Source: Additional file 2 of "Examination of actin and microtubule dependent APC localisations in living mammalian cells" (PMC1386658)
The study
The authors express human APC fused to the fluorescent protein EGFP in COS-7 cells and use time-lapse fluorescence microscopy to ask where the protein sits and how it moves. Earlier work had described clusters of APC at the ends of some microtubules near the cell edge.

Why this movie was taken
It is part of the basic description of full-length GFP-APC in untreated cells, here a small region at the cell periphery. GFP-APC is the only label; microtubules are not stained separately, but GFP-APC can also mark their distal segments. There is one panel in inverted grey scale, so darker means more GFP-APC. Black arrowheads were added by the authors to point out puncta. Widefield fluorescence, 63x oil lens, 37 °C, one frame every 5 s; 21 frames, so about 100 s if none were dropped. No clock is printed. The scale bar is unlabelled; bars in the matching figure are 10 µm.

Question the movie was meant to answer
How do individual GFP-APC puncta near the cell periphery behave over time, and what happens to them at the cell edge?

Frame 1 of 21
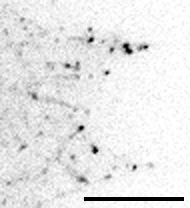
APC is a large scaffold protein that binds microtubules directly, through a basic C-terminal region, and also through partners such as EB1 and, in other studies, kinesin-2 and kinesin-1 [PMC4895226]. In cells examined earlier, APC particles travelled outward along a subset of microtubules and accumulated near their plus ends, where APC is thought to link microtubules to the cortex and regulate their stability; it stabilises them in some settings but promotes shortening in LLC-PK1 cells [PMC11617872]. This COS-7 cell expresses GFP-APC, so each punctum is probably an assembly of many molecules. The movie asks whether such puncta move, pause, merge or disperse, and what happens when they run out of cytoplasm at the cell edge.

At the start, GFP-APC is already unevenly distributed. Toward the cell body, diffuse signal probably reports a soluble or out-of-focus pool that thins toward the margin. The most intense clusters sit peripherally, with the largest near the outer end of what is probably a protrusion. Faint tracks, some carrying a punctum along or at the end of them, fit GFP-APC coating distal microtubule segments, although no tubulin marker confirms this. Several strong puncta, including an isolated one near the margin, show no visible track; they could ride undecorated microtubules or be held at the cortex or membrane. One frame cannot tell transported puncta from anchored ones.

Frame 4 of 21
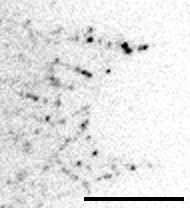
GFP-APC now divides into a moving population and a nearly stationary one. In the cell just behind the isolated marginal punctum, an elongated assembly advances about 2 µm in 15 s, roughly 0.14 µm/s if the bar is 10 µm. The advance is fastest in the first 5 s, near 0.3 µm/s. A faint track extends behind it by the third and fourth frames, so the assembly is probably following a microtubule. It could ride a growing plus end or be carried by a plus-end-directed motor. The speed favours the growing end, because rapid motor-like runs of GFP-APC in another movie of this study reach about 2 µm/s, but a slow or interrupted motor is not excluded.

The isolated punctum ahead shifts by only a fraction of a micrometre, and the large upper clusters barely move, which suggests cortical tethering or stalling at microtubule ends.

The stationary puncta still exchange or lose material: the one just inside the large cluster fades, and a lower punctum at the end of a track dims into scattered signal, then is compact again by the fourth frame. APC unbinding, rearrangement or focus drift could each explain this.

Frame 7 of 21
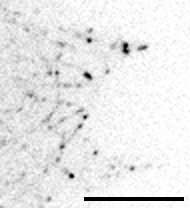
GFP-APC now moves in both directions, so the earlier picture of outward-moving and stationary puncta was incomplete. Near the lower margin, a punctum retreats about 2 µm toward the cell body between the fifth and seventh frames, at 0.2 µm/s or slightly more. It intensifies, while the track that lay beyond it disappears. A shrinking microtubule gathering APC at its retreating end would explain this; dynein-driven transport with loss of APC from the track is another possibility.

Higher along the margin, another punctum advances about 1 µm over 10 s with a track behind it, then stops. By the seventh frame it is smaller, and a second punctum sits behind it on the track, either split off or newly arrived.

The elongated assembly stalls and compacts, losing its trailing track, still nearly 2 µm short of the isolated marginal punctum. That punctum dims progressively in place, probably through APC release, though focus drift is possible. The large upper cluster only reorients, as expected if it is tethered.

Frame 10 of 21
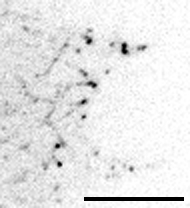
GFP-APC now gathers where tracks meet, and part of an assembly seems to change tracks. The stalled elongated assembly advances again, about 1.2 µm in 10 s, to the tip of a second track on which APC has just strengthened. By the tenth frame most of the signal sits on this second track, its decoration concentrated toward the tip, while a smaller remnant stays on the original one. APC multimers bridging two microtubules could pass material across, though independent arrivals at the crossing could look similar. Just below, two converging tracks give way to a new compact punctum, consistent with outward delivery and accumulation.

The divided punctum noted earlier now shows partial deposition. Its outer part stays within about 0.2 µm of one place, while the inner part travels about 3 µm inward at roughly 0.2 µm/s and apparently fuses with another punctum, becoming more intense. The decorated track joining the two fades as they separate. A shrinking microtubule that drops some of its APC and sweeps up the rest would do this; the authors describe such deposition in another movie of this study, and APC follows shrinking ends in LLC-PK1 cells [PMC11617872]. Dynein-driven transport is not excluded. The lower punctum pauses, then resumes its retreat at a similar speed.

The large upper cluster holds position. The isolated marginal punctum does too; it brightens, then dims again by the tenth frame, and the outermost cluster does the same, so focus may account for both.

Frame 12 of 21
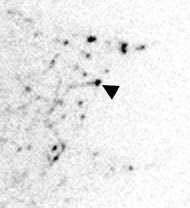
GFP-APC carried by separate assemblies now coalesces at what is probably a microtubule end. The two lobes of the assembly marked by the arrowhead merge into one compact punctum within 5 s, with little net travel. The punctum then advances about 0.3 µm in the next 5 s, trailed by a decorated track about 2.5 µm long. Because both lobes end at the tip of a single visible track, the track change inferred earlier is less certain; the split may have been a transient rearrangement. Either a plus-end motor or a growing end could drive the advance.

A second, weaker assembly is also on its way out. Between the arrowed punctum and the upper clusters, it advances about 1 µm in 10 s, near 0.1 µm/s, on a course toward the margin.

Accumulation is reversible: the compact punctum just below becomes rounder, then fades sharply while drawing back slightly, as its track breaks up. APC release or microtubule shrinkage could explain this, with focus drift a possible contributor.

Near the lower margin, one punctum moves inward at roughly 0.17 µm/s, then stalls about 1 µm from its neighbour, so proximity alone does not make puncta fuse. The isolated marginal punctum dims further without leaving its place.

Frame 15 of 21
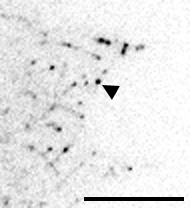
GFP-APC now arrives in succession along one path, and the arrowed punctum behaves as an endpoint: it rounds up and stays put while its trailing track fades. A swelling on that track condenses into a second punctum and advances about 0.8 µm in 5 s, to roughly 1.4 µm behind the first. By the fifteenth frame a smaller punctum remains there with another behind it, so the second either split or was joined by a later arrival; nothing has fused with the arrowed punctum. A motor carrying APC along a pre-existing microtubule fits sequential arrivals well, though a second growing end cannot be excluded.

Outward movement continues elsewhere. The weaker assembly above the arrowed punctum covers a further 1.1 µm and now trails a decorated track. Near the lower margin, a thin decorated track lengthens by about 2 µm in 15 s toward a faded marginal punctum, as expected of APC coating the end segment of a growing microtubule. Apparent tethering can also be released: the inner large upper cluster elongates into two lobes and advances about 1.3 µm, while the outer one only reshapes.

Traffic remains bidirectional. A punctum deeper in the cell moves inward at about 0.15 µm/s and intensifies, while one of the lower close pair moves outward with a track behind it, separating from its neighbour, probably on a different microtubule.

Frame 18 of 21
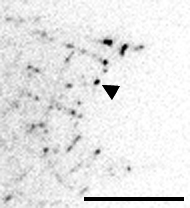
GFP-APC is now both concentrating at endpoints and dispersing again. Above the arrowed punctum, the outward-bound assembly, trailed by its decorated track, advances another 0.9 µm in 15 s, slowing from about 0.09 to 0.04 µm/s as it becomes compact and intense. It comes to roughly 0.8 µm from the isolated marginal punctum without merging, as expected if each occupies its own microtubule end or cortical site. The inner upper cluster similarly gathers into its leading lobe.

Near the lower margin, the lengthening track reaches the faded marginal punctum by about the seventeenth frame. The punctum then strengthens and shifts about 0.5 µm outward, so a probable growing end appears to deliver APC to it and carry it on.

Deeper in the cell, two puncta coalesce into one intense body, which breaks into weaker pieces 5 s later, so fusion can be transient. The lower outward mover advances about 0.8 µm in 5 s, then spreads into a thin rod nearly 2 µm long, probably APC redistributing along the microtubule lattice.

The arrowed punctum holds position, slightly elongated. Its nearest follower fades and the next one back appears to retreat inward, weakening the earlier picture of steady successive delivery; APC release or microtubule shrinkage could explain this.

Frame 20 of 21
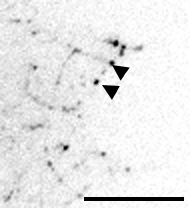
The second arrowed punctum shows that slowing near the edge need not lead to a stop. This upper assembly, which had almost halted, now advances 0.3–0.4 µm in each 5 s step, roughly 0.07 µm/s, with faint track behind it. A growing microtubule end or a slow motor could drive this. The isolated marginal punctum beside it weakens while the lower arrowed punctum holds position, so each endpoint behaves independently. The inner upper cluster also moves outward, drawing a tail behind it, while the outer one separates into two weaker lobes. At the lower margin, the punctum reached by the decorated track creeps outward by a further 0.6 µm.

The lower thin rod reverses direction. Its APC first gathers toward the outer tip, then a compact, intense punctum appears about 1.2 µm further inward within 5 s, with no track left beyond it. As in the earlier retreats, a shrinking microtubule sweeping up APC fits; dynein could also carry it.

Deeper in the cell, APC decoration extends along a curved path several micrometres long, probably the lattice of one microtubule, and its outer end now meets the path of the second arrowed punctum.

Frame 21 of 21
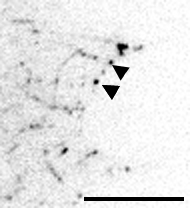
GFP-APC clusters at the edge can themselves coalesce: the inner upper cluster advances roughly half a micrometre and joins the outer one, whose lobes had just separated, in a single intense, branched body. Its tail largely disappears, so APC probably collects where microtubule ends lie close together, although one frame cannot distinguish true fusion from close overlap.

On the curved path behind the upper arrowed punctum, APC now forms two puncta, the nearer about 1.6 µm short of it. If material came from the earlier end of strong decoration, it moved at about 0.35 µm/s. That matches comet-like GFP-APC in another movie of this study (20.4 µm/min, or 0.34 µm/s, like EB1 on growing ends) and is well below the roughly 2 µm/s of motor-like runs, so a growing end fits at least as well as a motor; local condensation on the lattice is equally possible. The arrowed punctum ahead stops advancing and shrinks, while the lower one holds.

Near the lower margin, the punctum that had crept outward at the end of its track retreats about 0.8 µm, with track visible only on its cellward side, as a microtubule switching from growth to shrinkage would leave. The movie thus ends with APC still arriving, pausing, merging and retreating: the edge is a reversible stopping place.

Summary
GFP-APC forms puncta that probably travel, gather and redistribute on peripheral microtubules, seen only through faint APC-decorated tracks. At 0 s the strongest clusters already lay near the margin. By 15 s one assembly was advancing. It covered about 3.5 µm net by 55 s (about 0.06 µm/s, with faster bursts and stalls, assuming a 10 µm bar), became a compact, arrowed punctum and stayed near the margin until 100 s while its track faded. A second assembly travelled about 3.9 µm outward between 40 and 95 s, slowing but not stopping near 85 s, and halted by 100 s as the second arrowed punctum. Growing microtubule ends fit these speeds well; slow motors are possible.

From 20 s other puncta retreated at 0.15–0.2 µm/s or slightly faster, sometimes intensifying as the track beyond them vanished. One left part of its APC behind from 30 s. This fits shrinking microtubules better than dynein, without excluding it. Between 55 and 85 s puncta followed one another, merged, split and faded, and a decorated track lengthened to a marginal punctum, which strengthened, moved out and retreated by 100 s. Two large upper clusters joined at the end. Peripheral APC is therefore a changing balance of arrival, retention, loss and inward return.

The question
The movie answers partly. Behaviour is clear: puncta move outward (frames 1–4, 7–20), retreat (5–11, 19–21), pause, merge and split. Near the margin they mostly slow and stop. The first arrowed punctum holds from frame 12 to 21 and outlasts its visible track; the second advances from frame 9 to 20, then halts. Others fade, coalesce or turn back, so stopping is not one fixed fate.

The movie does not show the mechanism. Without tubulin, membrane or motor markers, motor transport cannot be separated from end growth, nor cortical anchoring from stalling at a microtubule end. A companion movie helps: after nocodazole, APC at a free edge loses its tracks and gathers into compact puncta that are mostly lost, while APC at cell contacts largely stays. The edge itself is only inferred here, and dimming may partly reflect focus or bleaching.

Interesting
1. Several "stationary" marginal puncta creep inward by about 0.4–0.7 µm in 100 s, and the first arrowed punctum does so by about 0.2 µm after stopping. APC might be coupled to retrograde actin flow, or the edge may retract. Low confidence: stage drift is possible, although one lower punctum shows little inward shift until a track reaches it. Image actin, membrane and a fixed fiducial, then block flow.

2. Some retreating puncta intensify while the distal track disappears (frames 5–7, 19–20), and one splits, leaving a remnant while the rest moves inward (7–10). APC could be swept up by a depolymerising end and partly dropped; APC tracks shrinking ends in LLC-PK1 cells [PMC11617872]. Moderate confidence in the pattern and the cause. Co-image tubulin and EB1, inhibit dynein, and suppress microtubule dynamics.

3. Puncta merge within 5 s, yet some split soon afterwards (11–12, 17–18), while others stay apart at about 1 µm. Assemblies may be loose multimers whose contact depends on microtubule layout. Low to moderate confidence, since overlap can mimic fusion. Use faster, higher-resolution two-colour APC imaging, photobleaching, oligomerisation mutants and endogenous tagging to exclude overexpression effects.

